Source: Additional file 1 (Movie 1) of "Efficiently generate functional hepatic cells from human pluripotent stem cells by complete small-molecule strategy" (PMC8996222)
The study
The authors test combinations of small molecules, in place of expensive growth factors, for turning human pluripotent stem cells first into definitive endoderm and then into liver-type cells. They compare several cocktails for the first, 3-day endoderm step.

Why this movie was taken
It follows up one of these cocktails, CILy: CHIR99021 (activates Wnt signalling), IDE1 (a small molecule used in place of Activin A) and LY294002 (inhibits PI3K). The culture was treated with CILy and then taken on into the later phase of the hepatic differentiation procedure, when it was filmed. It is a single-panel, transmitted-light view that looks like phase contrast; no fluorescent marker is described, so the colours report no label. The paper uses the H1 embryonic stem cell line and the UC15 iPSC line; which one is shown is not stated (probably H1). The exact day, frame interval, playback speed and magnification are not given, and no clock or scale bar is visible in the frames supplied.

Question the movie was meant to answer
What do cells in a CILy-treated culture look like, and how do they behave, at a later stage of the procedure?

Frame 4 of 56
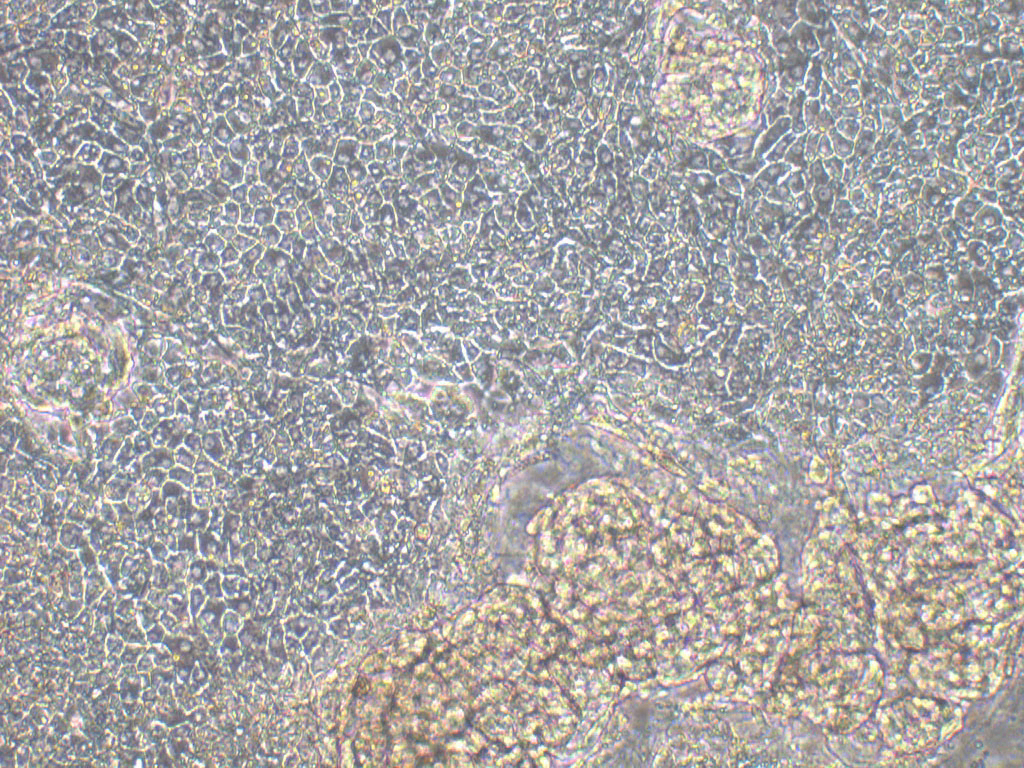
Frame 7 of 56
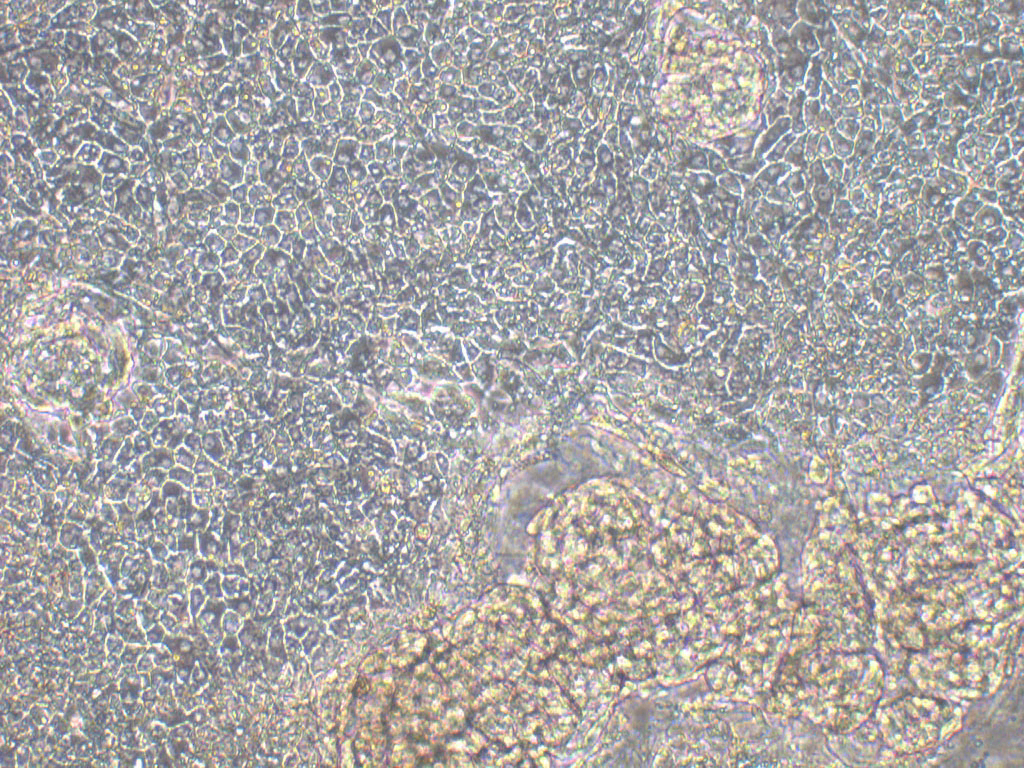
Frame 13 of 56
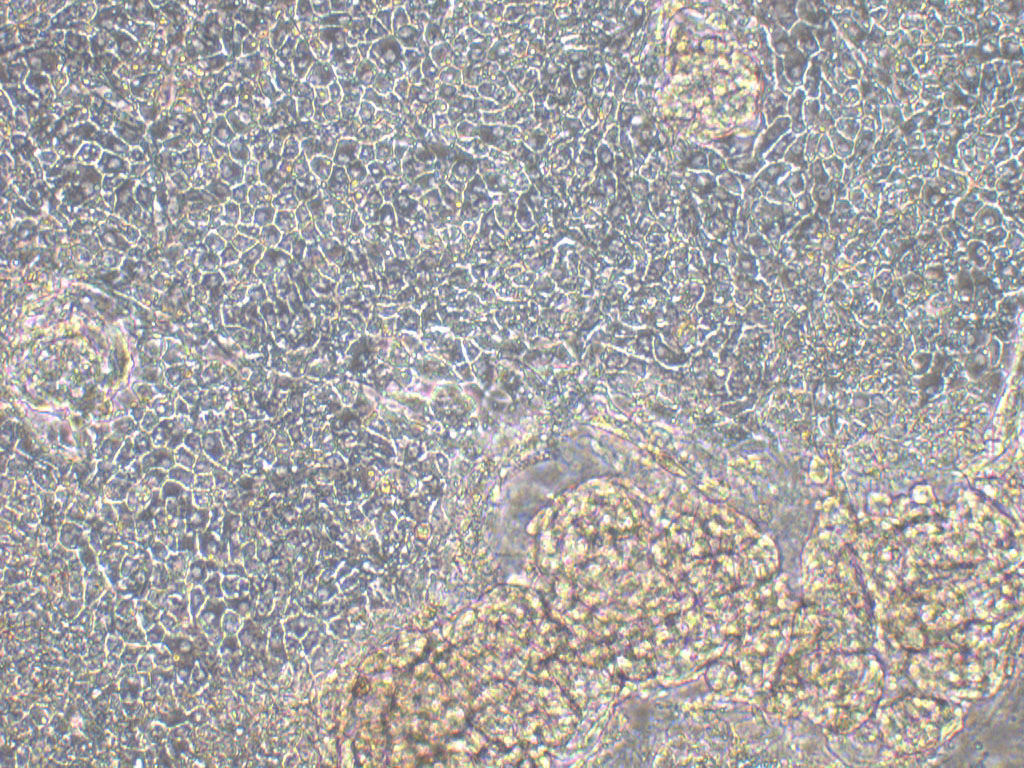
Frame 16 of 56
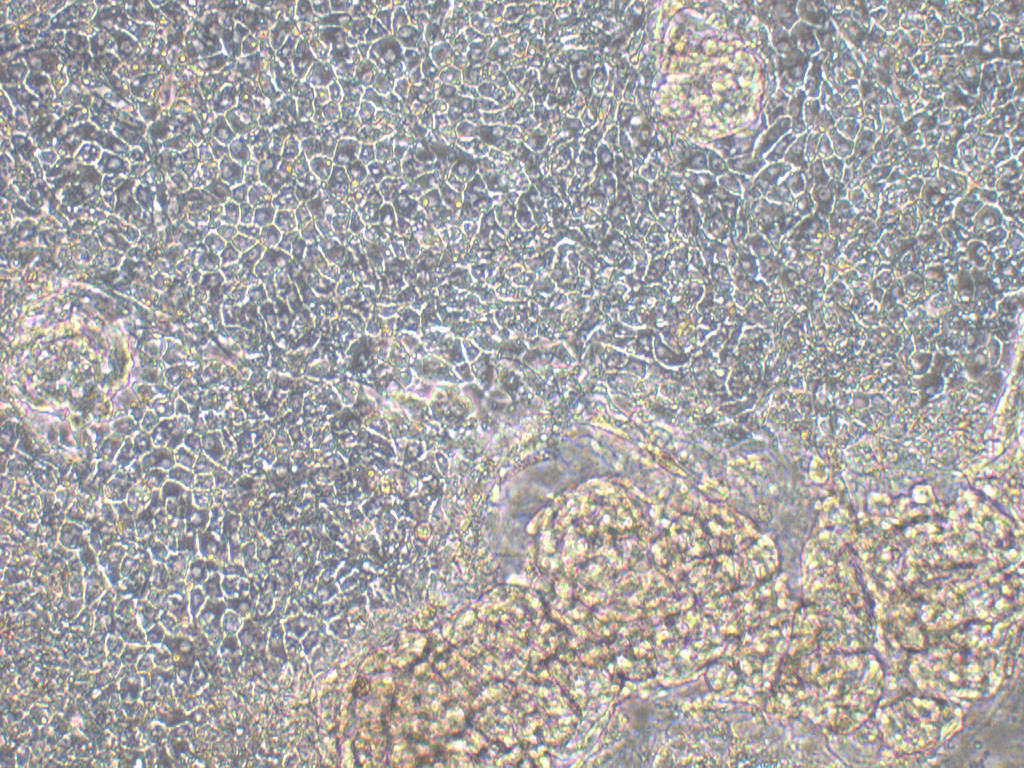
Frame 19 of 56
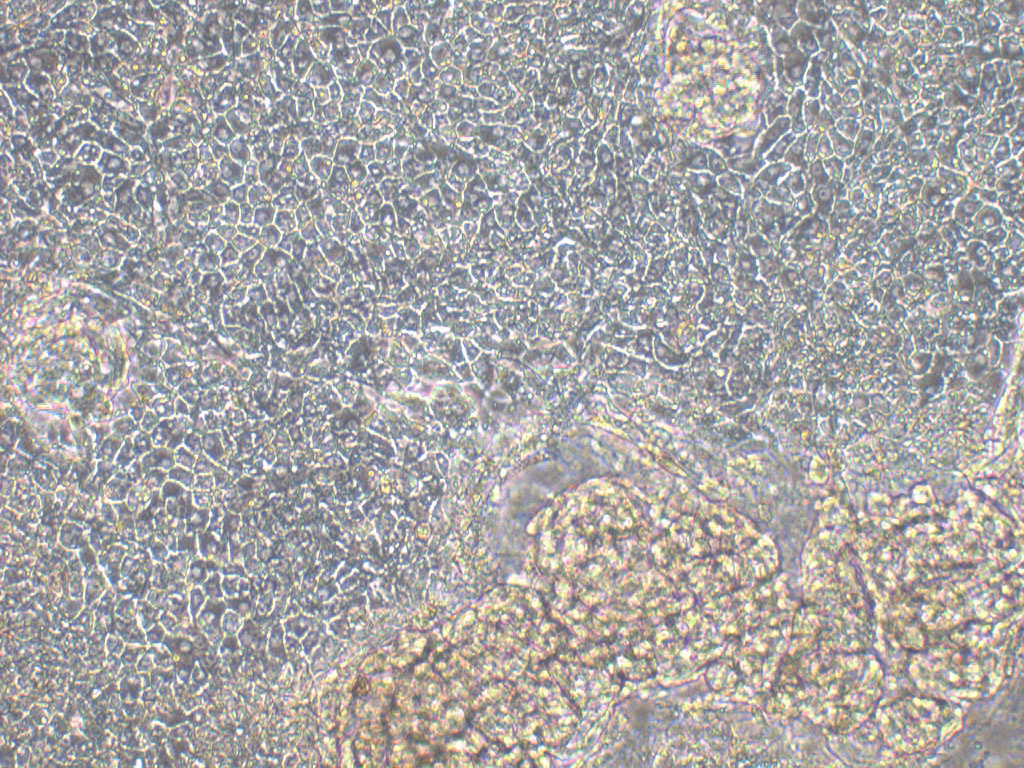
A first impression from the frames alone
Reversible, muscle-like contraction at four separate sites in a culture intended to become liver. Seen: the patch is drawn inward at frames 4, 16 and 25, the upper cluster at 13 and 19, the left cluster at 19 and the large mass at 22. Each site returns to its resting shape in a later image, and the polygonal sheet away from them keeps its positions and neighbours. Established: Wnt activation gives primitive-streak-like progenitors, which can become endoderm or mesoderm, including heart, and strong Activin/Nodal signalling favours endoderm. Inference: some CILy-treated cells probably became cardiomyocyte-like, perhaps because IDE1 supplied too little Activin-type signal. The background mentions only endoderm and liver, so contraction is not explained by the intended fate. Smooth-muscle-like or stromal cells are not excluded, because there is no clock.

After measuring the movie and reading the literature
Heart-like beating patches in a liver-directed culture
In one filmed field of a stem-cell culture meant to become liver, four separate clumps shorten inward and relax while the surrounding cell sheet stays still, and the source paper already describes them as contracting heart muscle cells, though it shows no heart-marker stain.

What cannot be tested comes first. The movie has no label, clock or control, and I found no cardiac marker in the paper's figures or its reagent tables. Cardiac identity and its cause therefore remain inferences.

The culture was steered toward endoderm with CHIR99021, IDE1 and LY294002, then carried on toward liver. Most of the field is a quiet polygonal sheet with raised clumps in it. The file is thin: about ten distinct images, nearly all held for three frames, with frames 31-56 replaying 1-26.

Within those images the first reader's observation holds at 4 of 4 sites, in one field. The patch by the pocket moves at frames 4, 16 and 25, the upper cluster at 13 and 19, the left cluster at 19 and the large mass at 22, by 0.6-1.8 px rms. All 7 full events converge inward, with divergence at least four times the extreme found in 39 quiet sheet boxes, where displacement never exceeds 0.14 px. That is shortening, not drift or flow. The sites return to rest within about 0.1 px, the left one less exactly at 0.27 px. Two of the four sites contract only once.

Speed is a clue, not proof. Tissue is combed line by line, as if it moved during readout of one image, clearly in 4 of 7 events, marginally in one, and not in upper 13 or patch 25. This favours a fast twitch, but the interval is unknown.

The reading as cardiomyocytes is the authors' own: they say CILy-derived mesoderm can become contracting cardiomyocytes and cite this movie. Day-3 data fit: higher BRA than the other small-molecule cocktails, an early WNT3A peak, BRA-positive clumps, and 85% rather than 98% double-positive endoderm. The first reader's cause, too little Activin-type signal, is only partly supported. Such signals are weak in CILy, but no weaker than in CI, and endoderm genes are higher in CILy than CI. The authors blame amplified Wnt. Neither explanation was tested against beating.

The nearest other paper opened, PMC8452541, shows that CHIR99021 dose separates endoderm from beating, troponin-positive cells, with 6.8% troponin-positive cells even at 3 uM.

What remains is a measurement: four foci, mostly caught contracting in different images. Independent pacemakers are possible, but upper and left coincide at 19, and ten images without a clock cannot decide. The observation is real and already explained in the source; its novelty is low.

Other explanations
1. Smooth-muscle or stromal contraction (about 9%). For: no cardiac stain, no clock, combing missing in 2 of 7 events and marginal in 1, 2 of 4 sites with one event. Against: displacement within one image in 4 of 7 events, and a large mass shortening as a unit; smooth muscle is usually slower (established knowledge).
2. Skeletal-muscle twitch (about 2%). No marker excludes it; compact masses moving together fit heart better (inference).
3. Stage drift, vibration, focus or medium flow (under 1% for the four sites). Against: 39 of 39 sheet boxes at most 0.14 px, and 7 of 7 events convergent. For: loose debris at lower right does move irregularly, so some medium motion exists, but not at these sites.
4. Splicing, compression or interlace artefact (under 1%). The replay and 3-frame holds are real editing effects; they cannot give site-specific convergence.
5. Passive pulling: explains the pocket wall (0.42-0.58 px with the patch) and slight dome stretch at 4/16/25 (divergence +0.9 to +1.2), not the four sites themselves, which converge.

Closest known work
Nearest: the source itself, PMC8996222 (opened): same movie and same conclusion.
Next: PMC8452541 (opened): 5 uM CHIR99021 gave 67.6% cTNT+ cells and a beating video, 3 uM gave SOX17+ endoderm with 6.8% cTNT+ cells. Same: Wnt level splits endoderm from cardiac mesoderm in B27-minus-insulin medium. Differs: Wnt-C59 cardiac protocol, no LY294002, IDE1 or hepatic step.
Not opened, abstracts only: PMC13701457 (PI3K inhibitors raise Brachyury and early myocardial differentiation in mouse P19CL6 cells); PMC5253508 (Activin-induced endoderm derivatives promote cardiomyocytes in human embryoid bodies); PMC3462754 (contact with endoderm-like cells induces cardiac progenitors).
Left as new: only the measurement in one field, namely four sites, their non-coincident timing and within-image speed. No new biology.

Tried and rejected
Beating rate per site: rejected, about 10 distinct images, no interval, second half a replay. Repeats after frame 30 as recurrence: rejected as looped footage. Drift: rejected. Lower-right corner as a fifth focus: rejected, loose debris with no consistent direction or convergence. Combing as proof of fast motion in every event: rejected, clear in only 4 of 7. Conduction between sites: untestable. Abstract searches found no direct report of beating cells as a by-product of another hepatic protocol; limited, not evidence of absence.

